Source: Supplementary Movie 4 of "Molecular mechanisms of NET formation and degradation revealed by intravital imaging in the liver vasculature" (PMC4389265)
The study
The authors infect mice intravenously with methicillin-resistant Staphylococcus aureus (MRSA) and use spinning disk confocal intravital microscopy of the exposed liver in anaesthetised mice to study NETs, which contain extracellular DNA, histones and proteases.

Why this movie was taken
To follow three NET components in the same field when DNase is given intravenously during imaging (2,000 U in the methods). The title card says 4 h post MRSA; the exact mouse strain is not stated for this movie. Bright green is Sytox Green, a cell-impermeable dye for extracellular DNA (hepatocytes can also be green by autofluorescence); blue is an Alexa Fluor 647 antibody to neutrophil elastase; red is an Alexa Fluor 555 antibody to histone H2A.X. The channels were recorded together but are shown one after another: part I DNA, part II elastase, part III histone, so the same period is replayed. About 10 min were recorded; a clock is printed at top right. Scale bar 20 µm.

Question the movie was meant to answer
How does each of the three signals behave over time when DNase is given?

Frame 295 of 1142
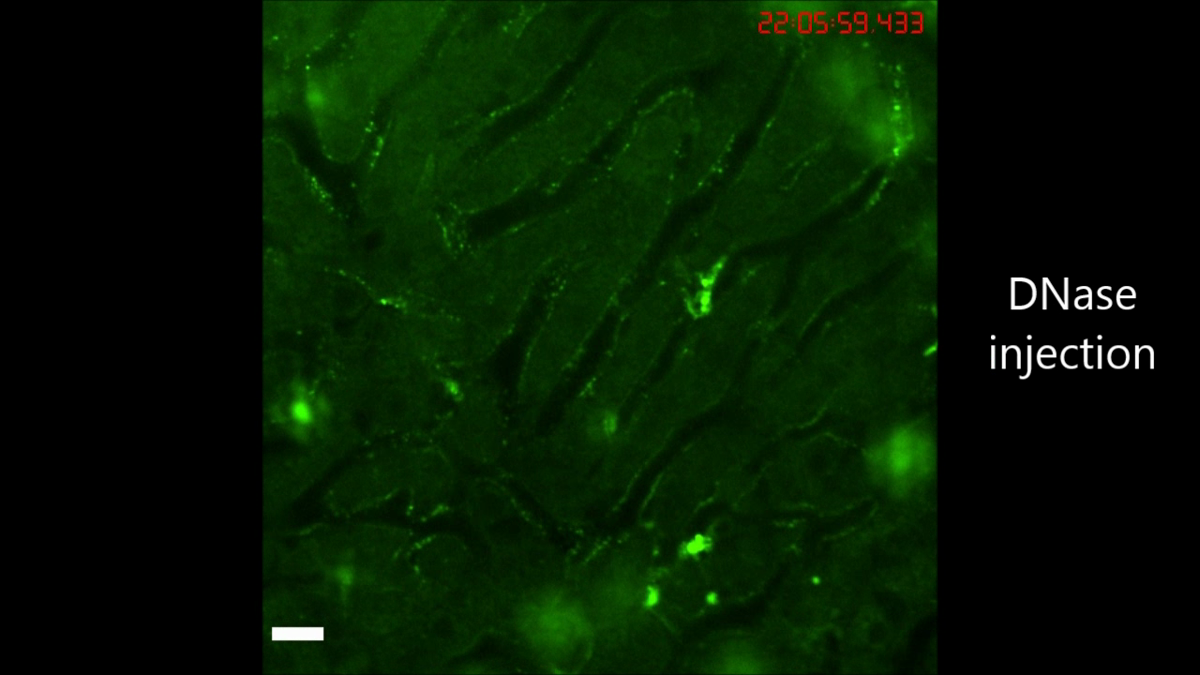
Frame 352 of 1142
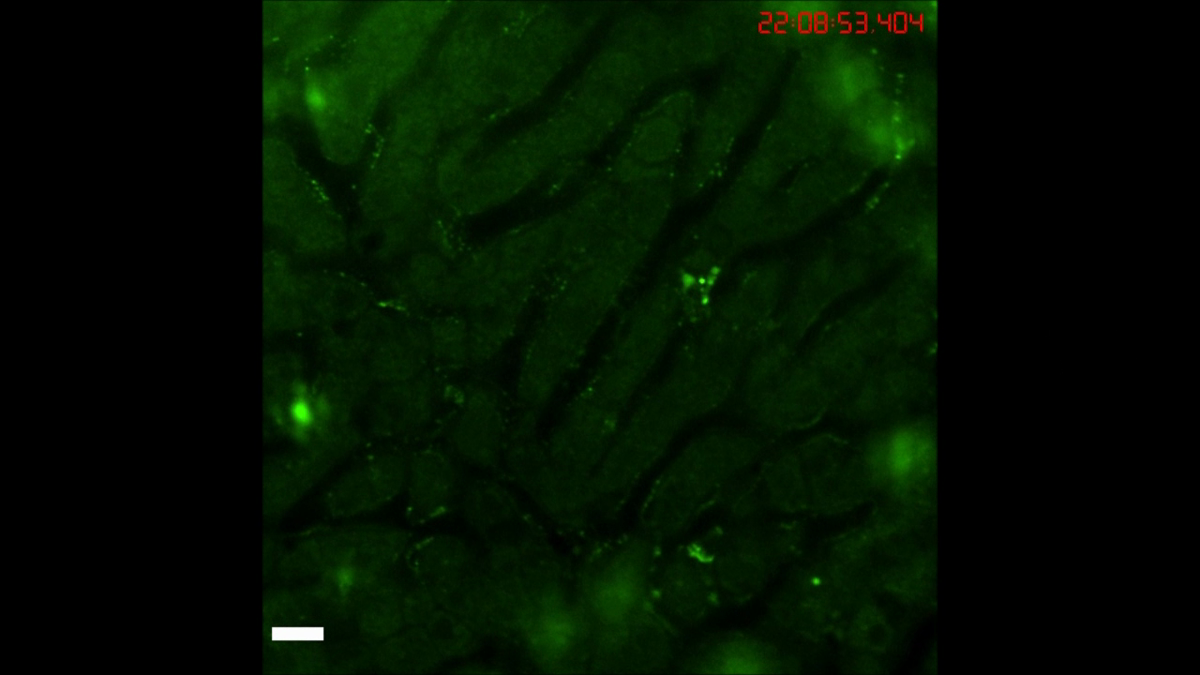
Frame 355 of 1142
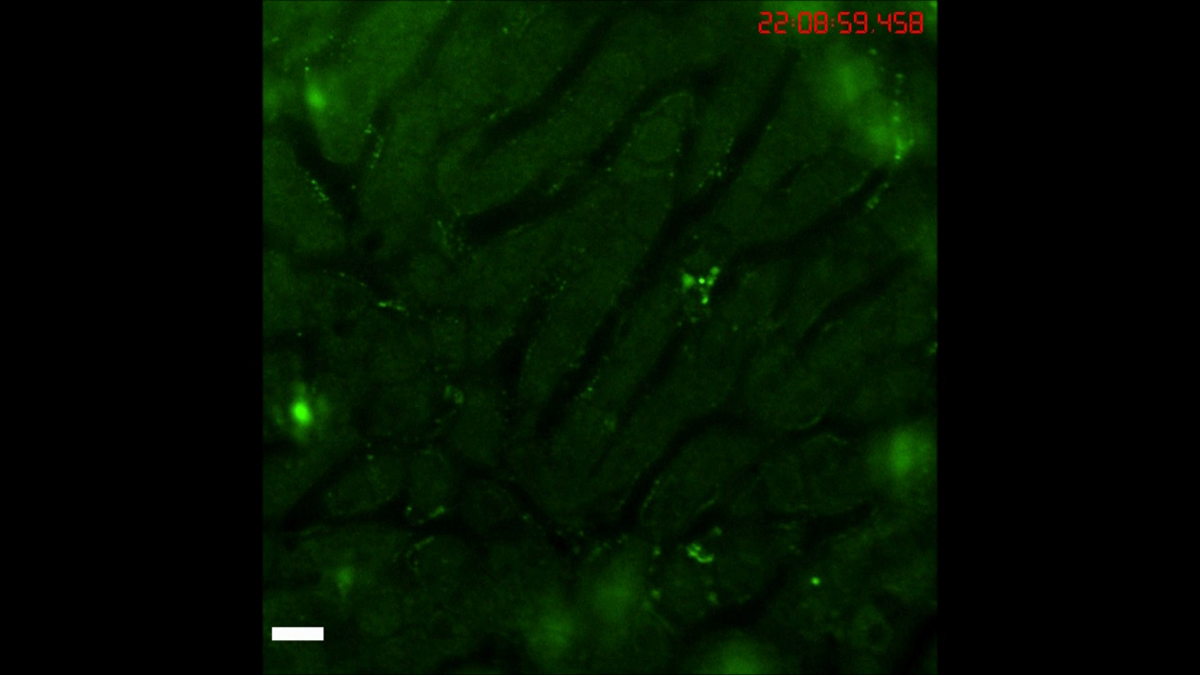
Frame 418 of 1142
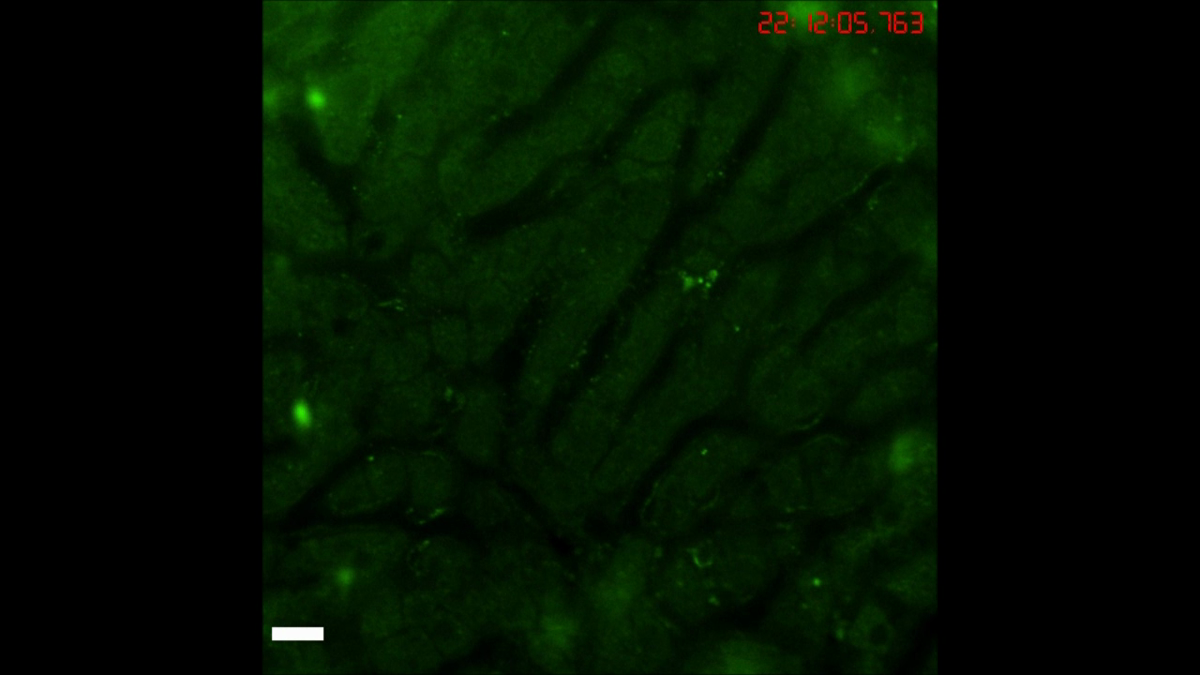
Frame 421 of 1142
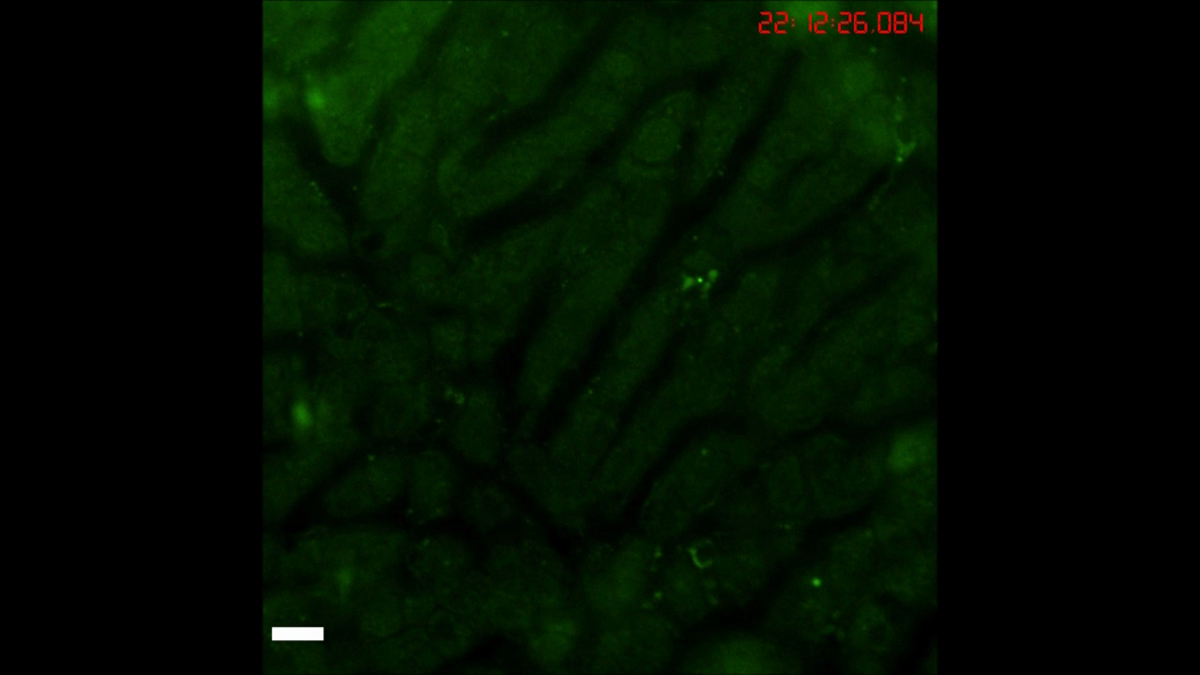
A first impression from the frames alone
NET proteins stay where the visible DNA is digested. Seen: both DNA deposits break up and almost vanish between frames 295 and 478. Elastase (610-811) and H2A.X (934-1141) label stays at the same sites to the end of the same clock period. Known: DNase cuts linker DNA and could release whole nucleosomes, so histone retention is the stricter test. Inference: a DNase-insensitive anchor (endothelial glycans, von Willebrand factor, or uptake by cells) holds most of the label, so losing Sytox signal does not mean the NET has been cleared. This is probably the movie's intended result. What the anchor is, and whether the protein is still harmful, are not shown.

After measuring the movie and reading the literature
NET proteins outlast digested DNA in liver vessels
In one living mouse liver, an enzyme that cuts DNA cleared the visible DNA of neutrophil traps within minutes while most histone and elastase label stayed in the vessels, as the authors already report; at two of four bright clumps the remaining label also changed shape.

The finding is real in outline, and is the result the movie was published to show. It comes from one mouse, without vehicle or isotype controls, so retention of label is seen but its cause is not.

When DNase is given, 4 of 4 bright DNA deposits fade to 0.03-0.12 of their starting signal. The hook begins within one or two recorded frames of the label; the large deposit starts later. Bleaching is an unlikely main cause: a Sytox-positive cell at the left edge holds its signal to frame 415. A second such cell fades, however, and a refocus at 419 takes part of the late loss. Movie 3 repeats the DNA loss but has no protein label; Movie 5 has no DNase.

Over the field, H2A.X does not fall (area 7.7% to 8.2%). Elastase falls (12.1% to 9.2%), but was already fading at 2.5% per minute before DNase against 3.4% after, and faded over hepatocytes as well, so a small DNase effect is not excluded. Most labelled pixels carried no visible DNA at the start, so their persistence is a weak test of what happens to NETs.

'Same sites' is true for 2 of 4 deposits. At the hook and the large clump, label inside the original outlines falls by about 30-43% and its pattern changes: H2A.X core correlation is 0.57 and 0.54 against a median of 0.86, while the surrounding tissue keeps 0.79-0.84. This is unusual but not unique, as 4 and 2 of 252 comparison patches change as much. At the large clump residual DNA follows the label; at the hook this is not clear. A cut but tethered clump relaxing, a moving cell, or a focal change could each explain it.

The anchor is not identified here. The paper's own experiments support von Willebrand factor in part and show residual elastase activity and injury 24 h after DNase, and heparin given from the start halves label. Glycans and uptake were not tested in this movie. Antibody specificity is the main weakness: two goat antibodies give near-identical patterns (r = 0.89), although uninfected liver stains weakly.

The claim is stated in the abstract, text and legend. The nearest other paper opened, PMC3289648, shows in vitro that DNase leaves NET cytotoxicity intact. Only the local shape change was not found in print, and its cause is untested.

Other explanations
1. Bleaching or focus makes the DNA loss: about 5% as main cause. Against: left cell steady to frame 415, deposits start to fall at different times, 1 of 1 other DNase movie repeats it. For: the right cell fades, and the 419 refocus takes part of the last loss.
2. Much label is nonspecific or already inside cells: about 35%. For: both are goat antibodies, patterns correlate 0.89, most label lacks DNA, no isotype control found in the text, figures and supplement text searched. Against: weak label in uninfected mice (Fig. 3); 63-66% of DNA pixels lie on label against a 9-13% shifted-mask null.
3. Protein falls with the DNA: rejected over the field for H2A.X; not fully excluded for NE (3.4 against 2.5%/min), nor locally at the large deposit, where NE puncta end at 0.63 (null median 0.80, 10th percentile 0.61).
4. The shape change at hook and large is a moving cell or focal change: about 55%. For: crescent borders a dark round body; 2-4 of 252 DNA-free patches change as much; 2 of 4 deposits do not change; patch DNA does not predict it (rho 0.17, p 0.12). Against a pure tissue shift: the surrounding ring keeps 0.79-0.88 while the core is 0.54-0.64.

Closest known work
PMC4389265 (source, opened): the same result from the same movie and the same inference, plus VWF; left as new only per-deposit traces and the shape change at 2 of 4 deposits. PMC3289648 (opened, DNase passages): DNase does not change NET cytotoxicity to endothelial and epithelial cells in vitro; same lesson, but no imaging of anchored protein in vivo. PMC10002918 (opened, keyword search only, no match): review of NET degradation. PMC11840154 (opened, 'DNase' search gave only reference-list hits): NETs in liver vessels. PMC9959986 (not opened, abstract seen): shape change of artificial DNA-histone meshes during DNase I digestion; a lead only.

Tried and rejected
1. Shape change unique to deposits: the first test put H2A.X at hook and large below all 84 patches; with deposit-free patches and a smaller core, 2-4 of 252 are as low, so the claim was narrowed. The two deposits also have stronger starting H2A.X contrast (SD 50 and 63 against a null median of 27), so the patches are not matched.
2. Patch DNA content predicting change: rho 0.17, p 0.12 without the two sites.
3. Selective loss of DNA-bound H2A.X: pixel-matched loss (0.77-0.79 against 0.89-0.97 in the three brightest bins) shrank to 0.89-0.93 against 0.98-0.99 in the two brightest bins with a jitter-tolerant measure, and vanished below 160; a small residual loss remains possible.
4. Sytox spill into red: none at the right cell (G 157, R 13); the left cell reads G 236, R 40, so not settled there.
5. NE fading as DNase effect: not accepted because it preceded injection and 1 of 2 mice in Movie 5 fades without DNase (86.3 to 77.8); the other, VWF-blocked, rose and then held (57 to 64.6).
6. Hook co-movement: DNA to same-time H2A.X 0.47-0.64, to starting H2A.X 0.41-0.54: no clear co-movement there.
7. Literature searches for later work on DNase-resistant liver NET proteins gave no closer paper.

